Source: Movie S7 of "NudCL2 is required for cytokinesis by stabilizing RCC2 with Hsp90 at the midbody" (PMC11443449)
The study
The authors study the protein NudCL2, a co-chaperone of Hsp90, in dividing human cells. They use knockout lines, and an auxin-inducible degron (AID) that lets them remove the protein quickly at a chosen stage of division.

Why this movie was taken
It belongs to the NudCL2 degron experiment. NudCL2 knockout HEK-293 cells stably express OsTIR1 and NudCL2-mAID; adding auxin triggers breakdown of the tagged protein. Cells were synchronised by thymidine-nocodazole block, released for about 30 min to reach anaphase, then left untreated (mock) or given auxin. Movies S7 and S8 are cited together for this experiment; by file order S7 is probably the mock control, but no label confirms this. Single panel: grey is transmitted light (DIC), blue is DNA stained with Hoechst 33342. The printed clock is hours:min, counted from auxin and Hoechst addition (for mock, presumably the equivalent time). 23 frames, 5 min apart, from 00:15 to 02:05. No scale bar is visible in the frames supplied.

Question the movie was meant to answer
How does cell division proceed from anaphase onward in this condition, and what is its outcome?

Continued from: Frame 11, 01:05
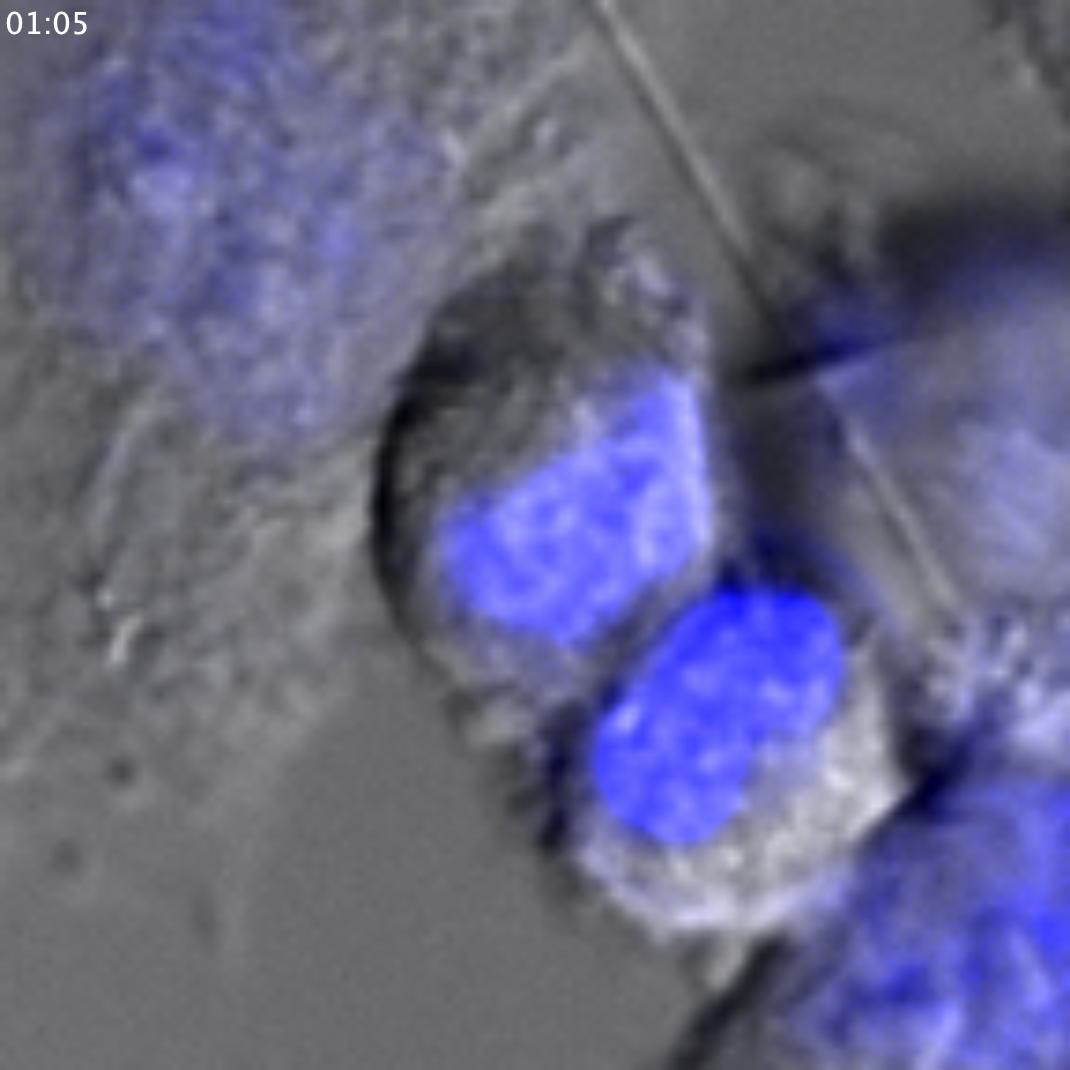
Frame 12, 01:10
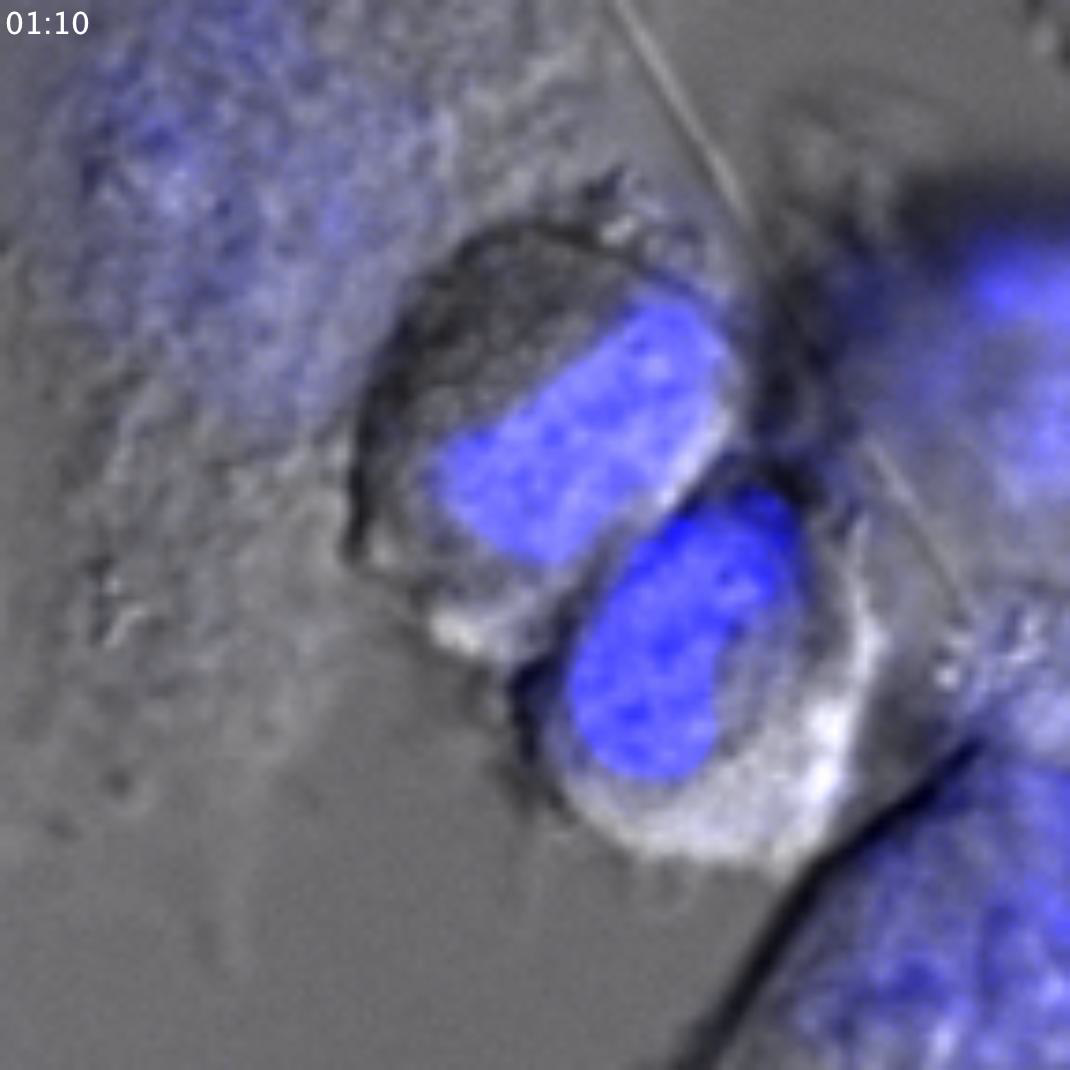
The daughters are settling into a side-by-side early G1 pair, with two separate nuclei and a contact that holds. The outer daughter has shortened and rounded, so its nucleus, now a smoother-edged block, lies nearly parallel to its sister's along their shared border. Its elongation at 01:05 was therefore brief or partly a matter of focal plane, which weakens my claim that re-adhesion had begun.

The neighbour-side daughter's nucleus has gone from oval to bean-shaped, indented on the side facing away from its sister. The outer daughter showed the same placement earlier, so a centrosome and associated membranes left at the old spindle pole may be pressing into the re-forming nucleus. A slight tilt could also reveal an existing hollow. Small Hoechst-poor spots in both nuclei may be nucleoli reassembling, but are too near the texture noise to count.

The furrow has not regressed and no DNA spans the border; any midbody is still hidden, so abscission remains undecided.

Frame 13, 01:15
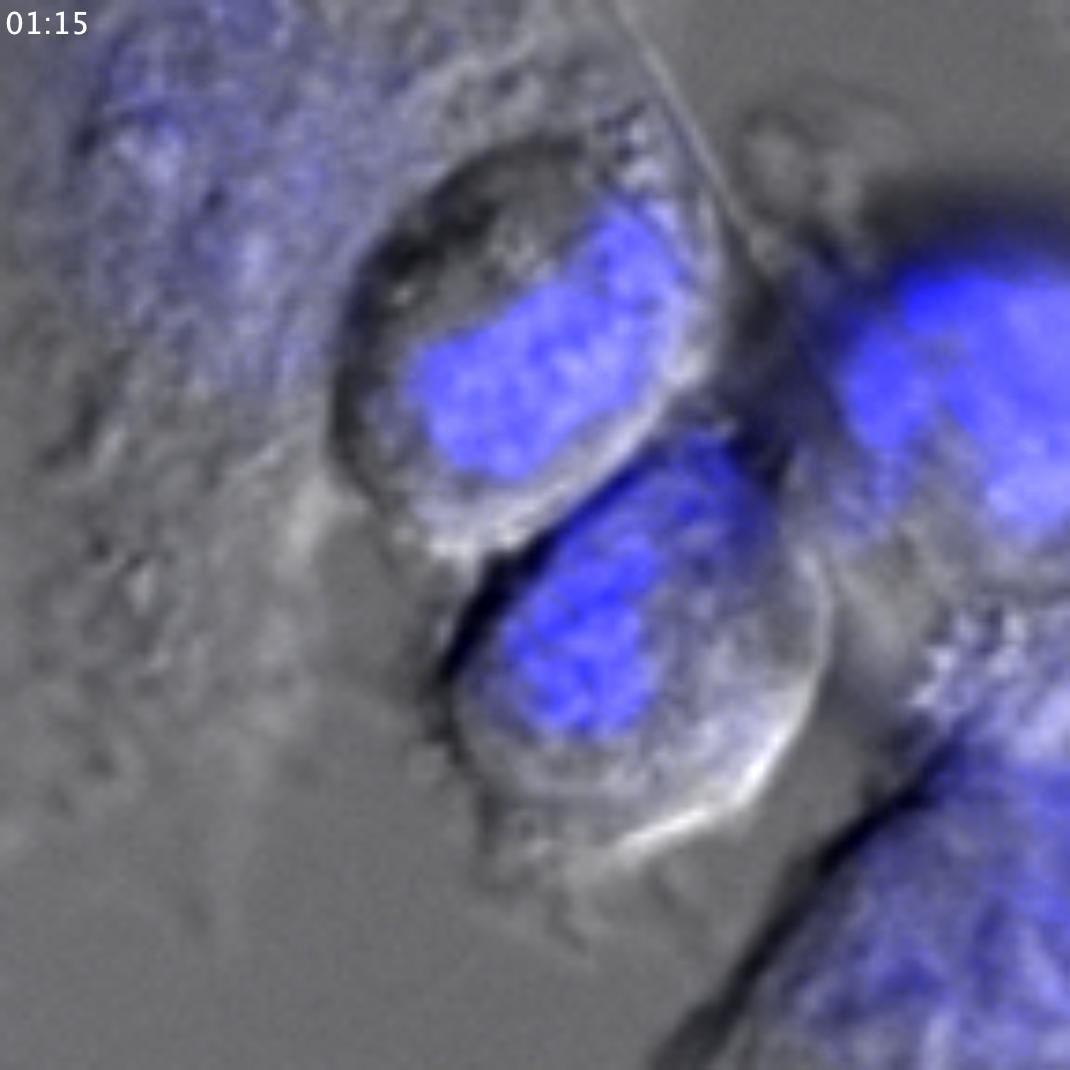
The daughters are holding as an early G1 pair while their nuclei keep reshaping and their contact tightens. The two cells now meet along a longer, straighter border, as newly divided epithelial cells do when they build adhesion across the former furrow; the pair's drift and a focus change could exaggerate this. The outer daughter's nucleus has become slightly concave on the side away from its sister, and its sister's indentation is deeper. That both hollows face the old spindle poles supports pressure from a centrosome and its associated membranes, though neither is marked.

The neighbour-side nucleus is dimmer at one end, most likely because it tilts out of the focal plane rather than losing DNA. A strip of cytoplasm now separates the outer nucleus from the border, a possible first step toward recentring. Abscission is still hidden.

The neighbour's DNA is bright again, with a cleft along one side. It was therefore out of focus at 01:05, but its stage remains unclear.

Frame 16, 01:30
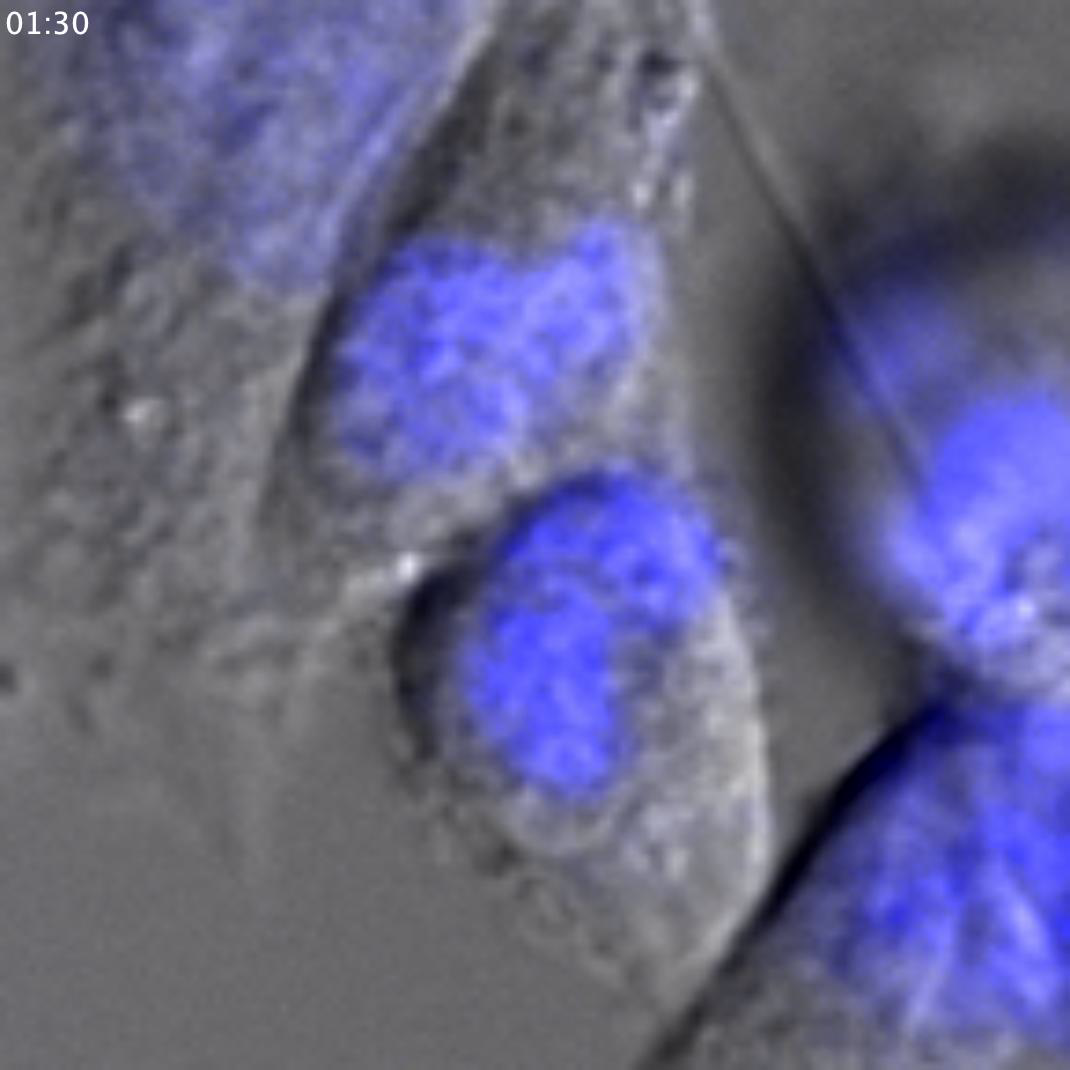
The daughters are now re-adhering and spreading as early G1 cells, pulling out in opposite directions. The neighbour-side daughter lengthens by 01:20, and by 01:25 both cells taper away from their shared border, a shape they keep at 01:30. Their bright, steep rims soften, as expected of flattening cells. Falling cortical tension and new integrin adhesions probably drive this, though neither is marked. Unlike the brief elongation at 01:05, this change persists.

Both nuclei broaden, and the outer one also looks paler, consistent with chromatin decondensing inside re-formed envelopes. Flattening and focus could add to this. The hollows facing the old poles remain, and the neighbour-side nucleus still bends round its own in a hook, its previously dim end sharp again, so that end had only been out of focus.

The border has become curved rather than straight, and by 01:30 the sisters are starting to come apart at its outer end, which weakens my 01:15 idea of tightening contact. A bright granule lies where the border opens, but without a marker it cannot be called a midbody, so abscission stays unresolved. The neighbour remains rounded; at 01:30 a faint, blurred Hoechst patch appears beside its main DNA mass, too far out of focus to call division or fragmentation.

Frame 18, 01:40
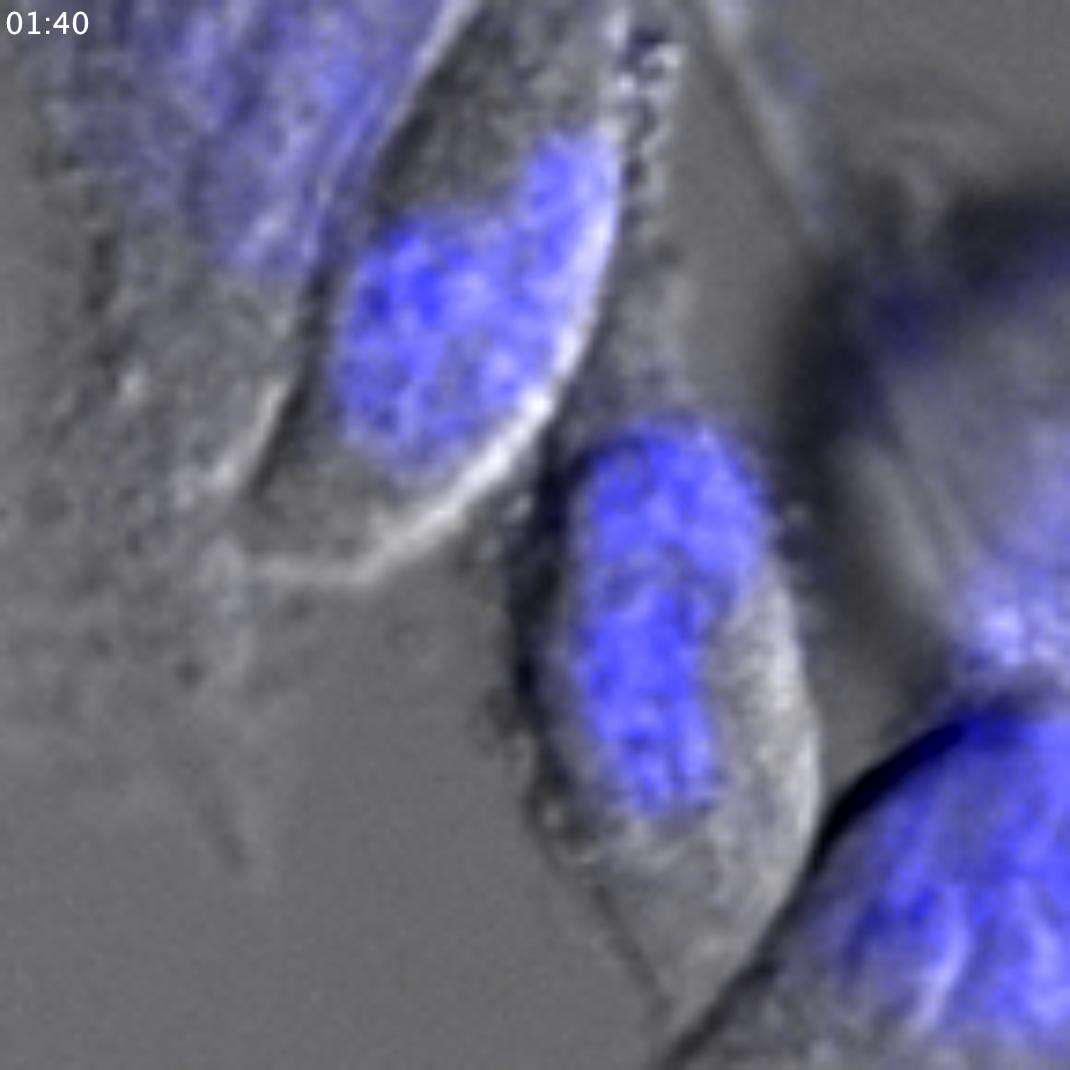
The daughters are peeling apart from one end of their former border while they elongate as separate cells. At 01:35 the outer end of the border has already opened, leaving a straight, bare edge on the outer daughter; by 01:40 that wedge is wider and the nuclei lie nearly a fifth farther apart than at 01:30. Spreading and traction on the substrate, with weakening adhesion between sisters, probably drive this. The sisters still abut along much of the outer daughter's flank, where grainy cytoplasm extends from the neighbour-side daughter, perhaps as a protrusion, though which cell owns it is unclear. No DNA crosses the border, but a thin bridge could lie there or out of focus, so this parting does not prove abscission. Small granules recur where the wedge closes; they may be the granule seen at 01:30, and a midbody or simple retraction debris would look alike here.

The neighbour-side nucleus straightens from a hook into a long band along the narrowing cell, as expected if cell elongation strains it through the cytoskeleton. The outer nucleus pales, then brightens again, so its earlier paleness was poor evidence of decondensation.

At 01:35 the neighbour's Hoechst signal lies in two bodies, a small round one and a larger mass. Both are out of focus and fade by 01:40, so division and nuclear fragmentation cannot be told apart.

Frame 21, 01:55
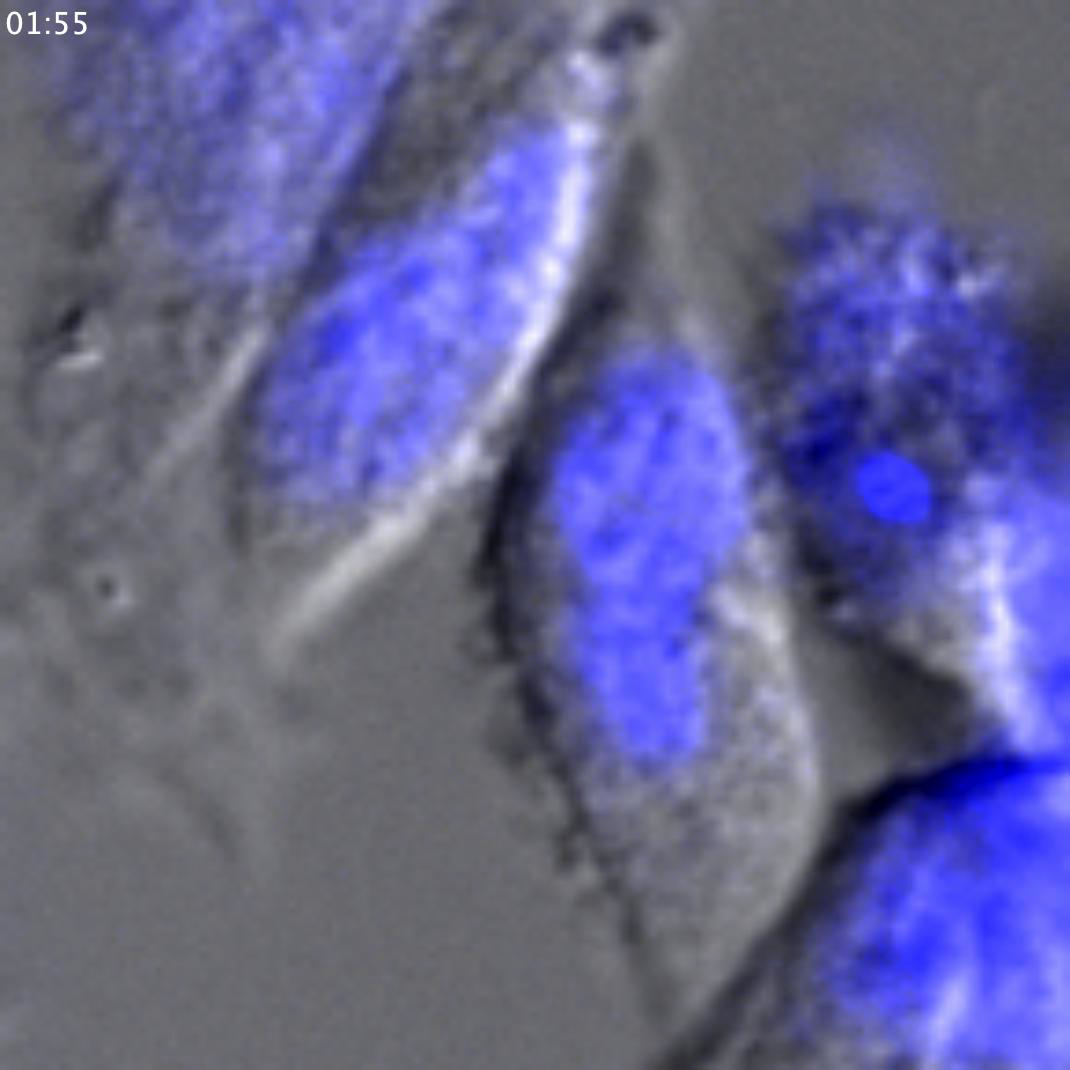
The daughters continue spreading as spindle-shaped G1 cells, each with a single nucleus, but they stay side by side rather than moving farther apart. The outer daughter draws out into a point from 01:45 and its nucleus lengthens with it while keeping a shallow notch, as expected if cytoskeletal tension reshapes the nucleus as the cell adheres. Its sister's nucleus stays elongated, with a shallow waist on the side away from the outer daughter. Hoechst dims and recovers in both, so it gives no measure of decondensation.

The grainy strip at 01:40 now appears continuous with the neighbour-side daughter, as a process tapering along the outer daughter's flank to its tip. Bare substrate shows only in the wedge at the other end, so the sisters still abut along most of that flank. A small granule at 01:45 and a thin link at 01:50 lie where the wedge closes. Either could belong to a bridge or to simple adhesion, so incomplete abscission cannot be excluded.

Beside this daughter, a ragged, grainy body comes into view at 01:50 over the blurred neighbour, with diffuse Hoechst signal and one compact, smooth, round DNA body. This is probably a dying cell with pyknotic chromatin, or a fragment of one. A blurred round Hoechst body lay at about this place at 01:35, so it was probably present already and has come into focus. Whether it derives from the neighbour is not shown, and it says nothing about this division.

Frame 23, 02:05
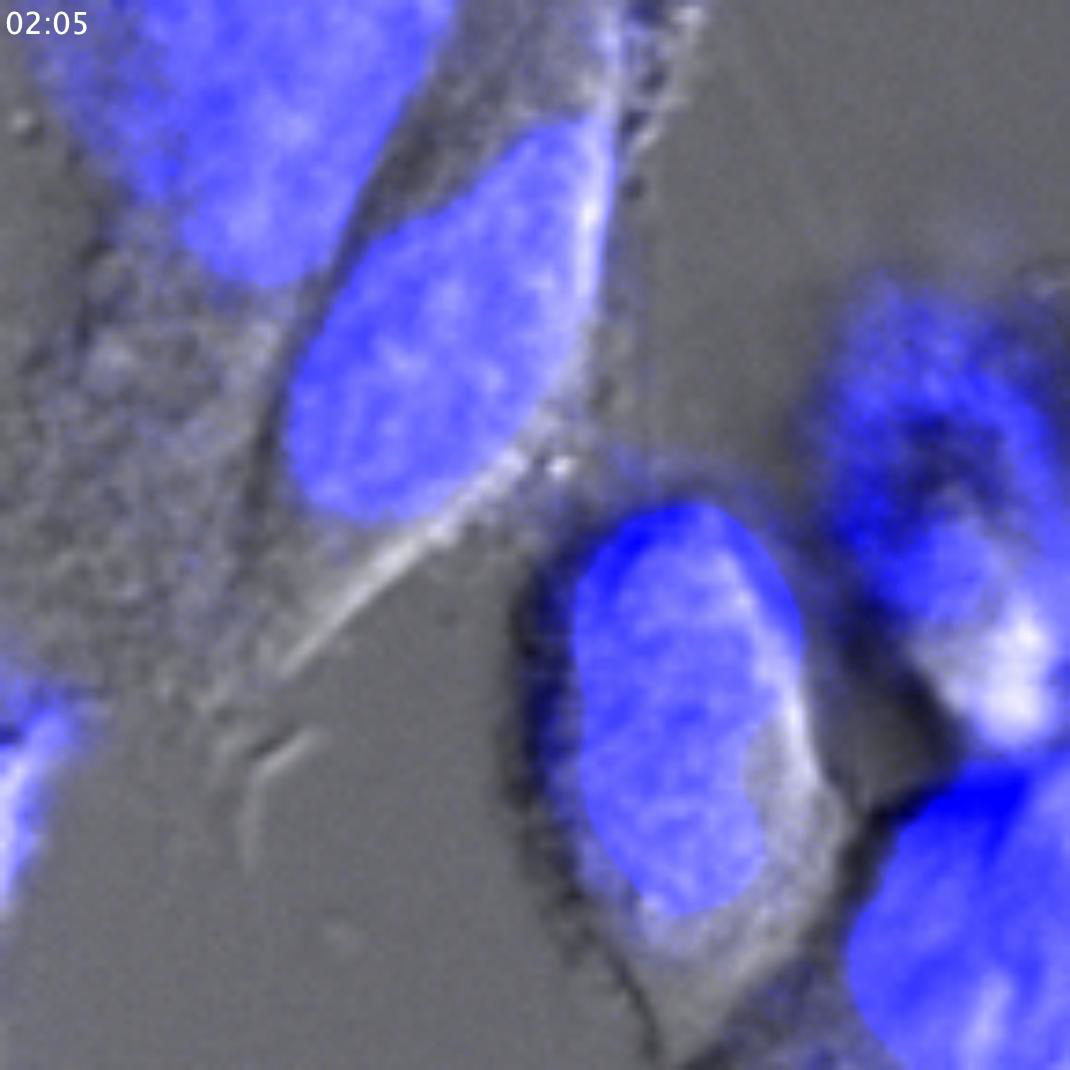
The division ends with two separate daughters, each with one nucleus, and the furrow has held for about 100 minutes. At 02:00 both are still spindle-shaped and lie side by side. By 02:05 the neighbour-side daughter has shortened and moved away from its sister's tip, its sister-facing end is blunt, and its tapering process is no longer distinct. Bare substrate now lies along the outer daughter's upper flank, so this is when most of the remaining contact is lost. The process probably retracted, though the focal plane shifted too, sharpening nearby nuclei and blurring the pyknotic body.

Both nuclei now look broad and smooth-edged, as expected of early G1 nuclei in flattening cells. However, a surrounding interphase nucleus brightened about twofold in the same step, so the imaging change may explain much of this apparent growth. The neighbour-side nucleus keeps a clear hollow on the side away from its sister, while the outer one keeps only a slight concavity.

Grainy material and a bright granule lie between the sisters, on the part of the outer daughter's rim where they last touched, possibly retraction debris or a midbody remnant. Abscission is therefore unproven, but neither furrow regression nor a DNA bridge is visible. The outcome is a normal-looking division, as expected of a mock control. The neighbour's fate cannot be read, because its DNA was out of focus for much of the movie.

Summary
An HEK-293 cell left mitosis by separating its chromosomes, cleaving between them and rebuilding a nucleus in each daughter. At 00:15 it was round and in early anaphase, with two chromosome bands still meeting at one end. By 00:20 the sets had moved apart, probably driven by the spindle, and they parted by another fifth by 00:25. By then a deep furrow, presumably closed by RhoA-dependent actomyosin, had split the cell. The daughters stayed round and pressed together until about 00:55, with intermittent blebs showing that their cortices were still contractile; the DNA masses drew closer by about a fifth at 00:55. From 01:00 to 01:15 their DNA took on the smooth, continuous outline of early G1 nuclei, although focus changes exaggerated that step. From 01:20 the daughters elongated and flattened, as expected when mitotic tension falls and adhesions re-form. Their border began to open at one end from about 01:30, but they lay side by side along the rest of it until 02:00, and their nuclei changed shape with them. At 02:05 they were two separate cells with one nucleus each. NudCL2, the spindle, actomyosin and nuclear envelope were not marked, so their roles are inferred.

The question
The movie answers this partly. For this one cell, division proceeds through anaphase (00:15–00:20), furrowing (00:25), nuclear re-formation (about 01:00–01:15) and spreading (01:20 onward). The outcome is two daughters with one nucleus each (02:05). I saw neither furrow regression nor a binucleate cell, and the joined DNA seen at 00:15 left no visible bridge. The companion movie S8 differs: there Hoechst-stained DNA trails between the sets at 00:25–00:35, the waist grows shallow by 00:45, and by 00:50 both DNA masses share one rounded outline. That contrast makes it likely that S7 is the mock control and S8 the auxin condition, though neither carries a label. Abscission is not shown: the sisters' contact hid any midbody until 02:00, and a thin bridge could lie out of focus afterward. One cell per condition cannot show that NudCL2 is needed. That requires many cells and proof of NudCL2 loss.

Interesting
First, both nuclei develop a hollow facing the old spindle pole. It is deepest in the neighbour-side nucleus at 01:15–01:35, about a third of the nuclear width at most, and that nucleus still has it at 02:05; the outer one's is shallower. A centrosome and its associated membranes may indent the re-forming nucleus. I am fairly sure of the hollows, less of the cause. Centrin, lamin and Golgi markers, with brief microtubule depolymerisation after furrowing, would test it.

Second, blebs return at 00:45–00:55, after furrowing and an apparent calm. Cortical contractility may outlast ring closure, though Hoechst phototoxicity could contribute. Confidence is moderate, because five-minute sampling misses individual bleb cycles. Faster imaging of myosin II and ezrin, at lower light and without Hoechst, would help.

Third, the sisters peel apart from one end, with a granule recurring where the opening closes, and part along their flank only at 02:05, about 100 minutes after furrowing. In other cells, daughters that respread pull on the bridge between them (PMC9730121), so traction may part these cells while a bridge remains, or abscission may have come first. The peeling is clear; the bridge's state and the granule's identity are unknown. Imaging tubulin, CHMP4B and a membrane marker in z-stacks, and testing cytoplasmic exchange by photoactivation, would separate these.

